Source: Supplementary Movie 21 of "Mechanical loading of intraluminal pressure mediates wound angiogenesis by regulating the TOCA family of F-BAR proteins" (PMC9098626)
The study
The authors cut small blood vessels in living zebrafish, film the repair, and ask how mechanical forces from blood flow affect endothelial cells in the two cut ends, upstream (still fed by the heart) and downstream.

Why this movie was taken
Endothelial cells in these vessels normally polarise against blood flow, so after a cut the cells at the two ends start with different orientations. To reduce this flow-induced polarity, one-cell embryos of Tg(fli1a:EYFP-Golgi);(fli1a:mCherry) were injected with low-dose aplnrb guide RNA plus Cas9 (partial knockout). At about 3 days, one arterial intersegmental vessel was laser-cut in the mid-trunk. Larvae were chosen whose upstream cells had the Golgi in front of or level with the nucleus, relative to the direction of elongation, just after injury. Single panel, confocal z-projections. Green: EYFP-Golgi (endothelial Golgi); magenta: mCherry (endothelial cells). Printed clock (h:min:s.ms) runs 0 to 6 h, about 20 min per distinct frame. Scale bar probably 10 µm (from the matching figure). The two ends are not labelled in the frames shown.

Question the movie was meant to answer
When flow-induced polarity is weakened, how does each cut end behave during repair, and where does the Golgi lie in its cells?

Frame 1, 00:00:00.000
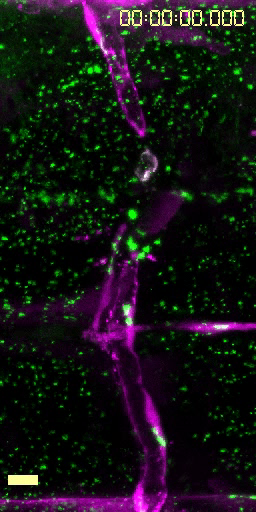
An arterial intersegmental vessel is a narrow endothelial tube that carries blood from the dorsal aorta up to the dorsal longitudinal vessel. In other work its cells sense this flow, partly through the apelin receptor, and place the Golgi on the upstream side of the nucleus; loss of one aplnrb copy makes this less frequent (PMC4895482). After a cut, that bias would leave upstream cells with the Golgi behind the nucleus and downstream cells with it in front, relative to growth into the gap. Partial aplnrb loss should weaken this difference, so the experiment can ask whether Golgi position limits repair or whether another flow-related force, such as pressure in the blind upstream end, matters more.

The vessel is now severed, and no endothelial bridge joins its ends. If dorsal is up, as the anatomy suggests and the aorta at the base supports, the lower stump is upstream. The upper stump tapers to a narrow tip, while the lower one is wider and ends raggedly among bright fragments. An isolated mCherry- and EYFP-positive ring in the gap is probably a remnant of a damaged cell. In the lower stump, one Golgi lies partway toward the cut, just cutward of an mCherry-rich wall thickening, and another lies near the aorta, just aortaward of a second thickening. If the thickenings hold nuclei, the first cell has its Golgi in front and the second behind. Nuclei are unlabelled, and scattered EYFP specks outside the vessel are not endothelial Golgi, so polarity remains tentative.

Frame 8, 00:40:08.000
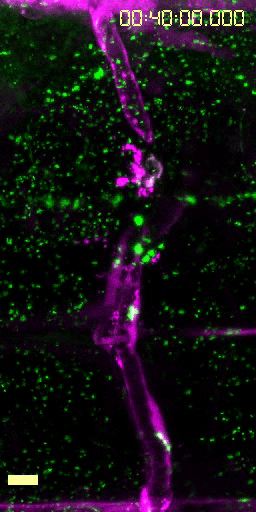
Clearance of damaged tissue is probably under way, while neither stump has yet clearly advanced. A granular, strongly mCherry-positive body appears beside the gap by 20 min, and by 40 min it has changed into a branched shape pressed against the ring-like remnant. This relocation and change of shape suggest a motile phagocyte, probably a macrophage carrying engulfed endothelial mCherry, although no leukocyte marker confirms this and drifting debris remains possible. The ring itself persists, so its removal is not yet visible.

The upper, presumed downstream stump still ends in a tapered tip, and its apparent shift matches movement of the surrounding tissue. Endothelial cells in the presumed upstream stump still have a ragged front, with diffuse mCherry near the cut but no definite sprout. Its two main Golgi keep roughly the same positions. EYFP along the wall nearer the cut, probably a third Golgi, becomes more compact, so cells show no large-scale Golgi reorientation before elongation.

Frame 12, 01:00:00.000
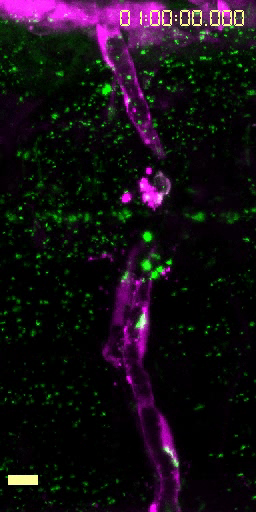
Clearance probably continues while both ends remain in a lag before elongation. The presumed macrophage, branched at 40 min, has retracted into a compact, mCherry-filled body still against the ring-like remnant, with two separate round pieces nearby. Holding position while changing shape would fit a phagocyte settling to engulf its target, but fragmenting debris could look similar. The ring persists, so its removal is not shown.

Allowing for whole-field drift, the upper stump gains no clear ground and keeps its tapered tip. The lower stump's cells outline a more continuous tube toward the cut, but its front still lies among the same EYFP-bright fragments. Loss of the crossbar may partly reflect a change in imaged depth, because mCherry structures beside the vessel also disappear.

The lower stump's middle Golgi has shifted slightly cutward, perhaps 2 µm, relative to nearby debris, while the other two barely move. This could be early cell movement or Golgi remodelling; without a nuclear marker, it does not establish repolarisation.

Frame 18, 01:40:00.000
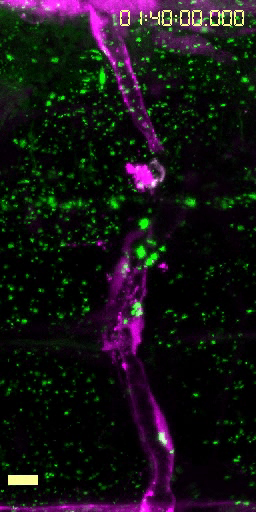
Endothelial cells of the lower stump are now reorganising behind the cut rather than extending into the gap. By 1:40 the clear wall outlines near the bend give way to broad, granular mCherry with a small side projection, while the tube below stays smooth with an open-looking interior. Membrane remodelling or partial lumen collapse in the injured segment could explain this. The faint wall arching toward the cut is clearer but gains little ground. The aorta, again visible at the base, supports calling this stump upstream.

The middle Golgi changes from a streak to a rounded cluster but keeps its place relative to debris, just cutward of the mCherry-rich thickening. If that thickening is the nucleus, this cell's Golgi stays in front while its cell does not advance.

The upper, downstream tip closes perhaps 3 µm on the ring, possibly a first slow extension. Beside the persistent ring, the presumed macrophage becomes lobed as its separate round pieces disappear one by one, probably merging with it, which modestly favours active clearance over drifting debris.

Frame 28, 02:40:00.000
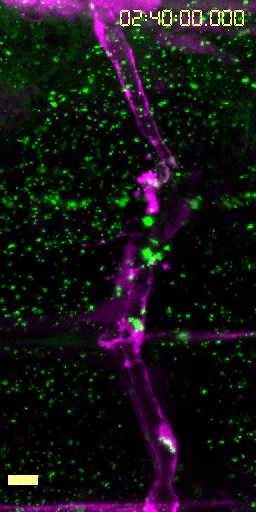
The downstream stump's endothelial cells have now begun elongating, whereas the upstream stump still remodels in place. Beyond tissue drift, the upper tip gains about 6 µm, meeting the ring-like remnant by about 2:20 and lying alongside it by 2:40; this strengthens the earlier hint of extension. It advances as a narrow extension of the tube, without visible filopodia or a resolvable polarised Golgi.

In the upstream stump, granular mCherry near the bend resolves into clearer walls and a small loop, suggesting membrane reorganisation, though focus may contribute. Its front gains no ground. The middle Golgi moves roughly 5 µm aortaward, closing onto the mCherry-rich thickening, whose aortic end stays in place. The Golgi therefore probably shifts within its cell and remains on the cutward side, if the thickening is the nucleus. On the opposite wall near the cut, the third Golgi splits in two and both parts move several micrometres toward the aorta, so this front cell may be withdrawing its contents from the cut.

The presumed macrophage holds the ring while a round EYFP body shifts about 4 µm toward it at 2:00. It then sends a thick arm, almost 10 µm long, that reaches this body by 2:40, when the body sits about 3 µm further away; nearby fragments stay put. Contact through unlabelled membrane would fit a motile phagocyte, but no engulfment is visible.

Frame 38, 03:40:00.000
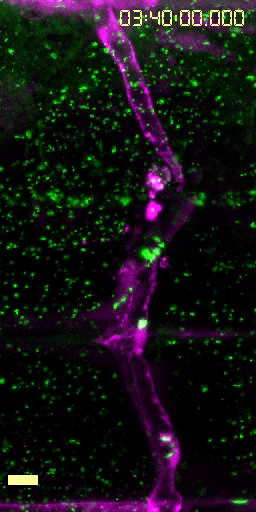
The downstream stump's endothelial cells now clearly elongate into the gap. The tip stays nearly still until 3:00, then gains about 8 µm by 3:40, passing the ring-like remnant while tissue drift is small. It remains narrow and tapered, with no Golgi cluster resolved near it, so its polarity stays unknown.

The upstream stump gains no clear ground. Its small loop at the bend becomes less distinct, suggesting continued membrane remodelling. The middle Golgi briefly stretches cutward at 3:20, then compacts with little net shift, still cutward of its thickening. The two parts of the opposite-wall Golgi join into one streak that has moved a further 4-6 µm toward the aorta. Near the aorta, the mCherry-rich thickening slides about 8 µm aortaward past its Golgi, which splits in two. If a nucleus sits in it, this cell's Golgi changes from behind to beside or in front of the nucleus, because the nucleus moves, and without outgrowth.

The presumed macrophage probably engulfs the round EYFP body: this body vanishes between 3:20 and 3:40, and an mCherry-rich lobe, linked to the main mass by beads, occupies its place. Phagosomal acidification could quench EYFP while sparing mCherry, though displacement out of view remains possible.

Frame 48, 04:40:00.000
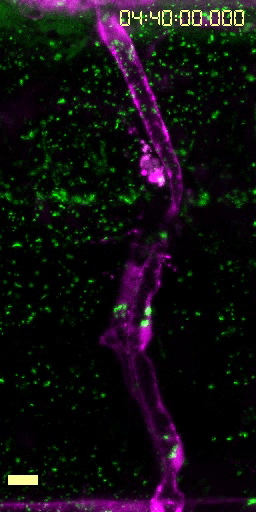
The downstream stump's endothelial cells continue elongating, while the upstream stump narrows without gaining ground. The downstream tip advances about 10 µm, slowly at first and fastest after 4:20. Paired walls run almost to its mCherry-rich point, suggesting that a lumen follows the tip closely; no Golgi is resolved there.

Upstream, the EYFP-bright cluster at the front dims by 4:20 and is nearly gone by 4:40, more like debris loss than a Golgi moving. The arching wall also fades, so it may have been damaged remnant, although a depth change at 4:40 could hide it. In its place two thin walls, about 5 µm apart behind the cut, converge on a faint narrow front that lies only about 5 µm from the downstream tip, a form ready to be met. The middle Golgi stretches cutward, compacts, then becomes two spots, remaining cutward of an mCherry-rich thickening. If that is the nucleus, this cell has kept its Golgi in front yet does not advance, suggesting that Golgi position alone is not sufficient; pressure in the blind end could be restraining it. The opposite-wall Golgi drifts a little further aortaward.

The presumed macrophage's lobe separates by 4:20 and vanishes by 4:40, as the main body, now including or hiding the ring, shifts along the downstream stump. Retrieval of the lobe is plausible but unseen.

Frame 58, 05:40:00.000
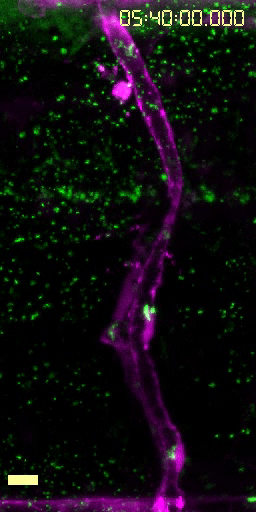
The downstream stump's endothelial cells have now reached the upstream stump, and an endothelial bridge joins the two ends. The downstream tip barely moves until 5:00 and gains about 3-4 µm by 5:20, when faint mCherry already lies in most of the remaining space; a distinct bridge is present by 5:40. First contact could therefore predate 5:40. The upstream front holds its place until 5:20, so downstream cells probably close most of the gap, although a late upstream contribution cannot be excluded. The bridge is narrow with no clear continuous lumen, so restored flow is not shown.

Upstream, the middle Golgi fuses into one cluster and stays cutward of the mCherry-rich thickening while its cell gains no ground; the Golgi on the opposite wall shifts about 9 µm further aortaward, away from the join. Front-placed Golgi still looks insufficient for outgrowth, consistent with restraint by pressure, which is not measured here.

The presumed macrophage compacts into a solid round body as the ring disappears, then travels roughly 25 µm dorsally along the vessel. This favours a phagocyte leaving with engulfed endothelial remains over drifting debris.

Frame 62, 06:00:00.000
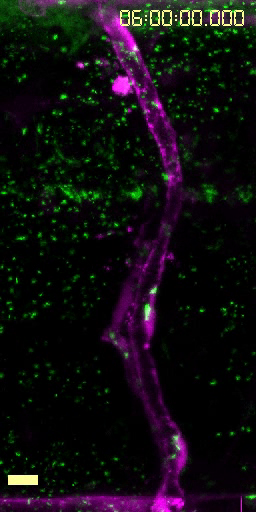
The repaired vessel is now consolidating, and the endothelial bridge is probably beginning to open. At 5:40 paired walls were separate only near its upstream end; now two walls with a dimmer centre, about 3-4 µm apart, run through the whole former gap. This fits early lumen opening, but a granular stretch just dorsal to it leaves continuity unresolved, and renewed flow is not shown. Cells of the downstream tube become more granular, with a less clear interior, which could reflect membrane remodelling or partial narrowing, although a change of depth could look similar.

Upstream, the middle Golgi elongates and a separate spot appears about 7 µm dorsally, further from the mCherry-rich thickening. The Golgi on the opposite wall stretches further aortaward, past the bend, and the aortic-side Golgi spreads alongside its thickening. Orientation is therefore mixed, and the upstream stump showed no clear outgrowth before contact. In this vessel, downstream elongation closed most of the gap even though at least one upstream Golgi seemed front-placed. That fits a restraint other than polarity, possibly pressure, which remains unmeasured.

The presumed macrophage stays round and nearly stops beside the downstream vessel.

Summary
Endothelial cells of a cut intersegmental vessel close the gap by elongating from a stump until the two ends join. In other work, blood flow biases where their Golgi lies (PMC4895482) and pressure loads the blind upstream end; neither flow nor pressure is measured here. For about the first hour, neither stump clearly advanced, while a presumed macrophage, mCherry-filled, gathered beside a remnant in the gap. The downstream (dorsal) stump gained perhaps 3 µm by 1:40, was clearly extending by 2:40, and passed the remnant by 3:40. It elongated further by 4:40, with paired walls suggesting a lumen close behind its narrow tip; its total advance was roughly 30 µm. The upstream (aortic) stump narrowed and remodelled its walls, and one Golgi moved far toward the aorta, but its front gained no ground up to 5:20. Faint mCherry lay across much of the remaining space at 5:20, a narrow bridge joined the ends by 5:40, and paired walls ran through it at 6:00. The presumed macrophage rounded up and moved dorsally along the vessel. Continuous lumen and renewed flow were not shown.

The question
Partly answered. The downstream stump closed most of the gap, while the upstream stump showed no clear outgrowth before contact (compare 0:00, 2:40, 4:40 and 6:00), although a late upstream contribution between 5:20 and 5:40 cannot be excluded. Upstream, the middle Golgi lay cutward of a probable nucleus from the start and throughout, yet its cell did not advance. The aortic-side Golgi began behind its probable nucleus and came to lie beside or in front of it as that nucleus moved aortaward by 3:40. The third Golgi, nearest the cut, has no clear nuclear reference. No Golgi was resolved near the downstream tip, so its polarity is unknown. Front-placed Golgi therefore looks insufficient for upstream elongation, which fits restraint by pressure without demonstrating it. Nuclei are unlabelled, and one vessel without a control cannot show how much polarity was weakened.

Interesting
First, the presumed macrophage may clear endothelial remains. A round EYFP body shifted toward and away from it, then vanished between 3:20 and 3:40 where an mCherry-rich lobe appeared, possibly because acidic phagosomes quench EYFP but spare mCherry, which resists acid quenching (PMC3931630). In other laser-cut intersegmental vessels, macrophages stay beside the vessel throughout repair (PMC6028026). Confidence is moderate for a phagocyte and low for quenching. An mpeg1 reporter with a pH sensor, and macrophage ablation, would test clearance and whether repair needs it.

Second, downstream cells seem to elongate as a tube, with walls nearly to the tip and no visible filopodia, whereas another study of cut intersegmental vessels reported rapid filopodial sprouting (PMC6028026). Lumen expansion, perhaps from blood entering backward through the dorsal vessel, could assist growth. Confidence is moderate for the shape and low for the cause. Plasma tracers, membrane and actin reporters, and temporary heart arrest would test this.

Third, the upstream Golgi nearest the cut moved steadily aortaward, by roughly 25-30 µm between 1:40 and 6:00, while the wall beside it lost its sharp outline. The front upstream cell may retract as the stump narrows, so the upstream end may be more than passively held. Confidence is high for the Golgi movement if it is one Golgi throughout, and low for retraction. A nuclear marker with single-cell membrane labelling would separate cell retraction from Golgi movement within the cell.

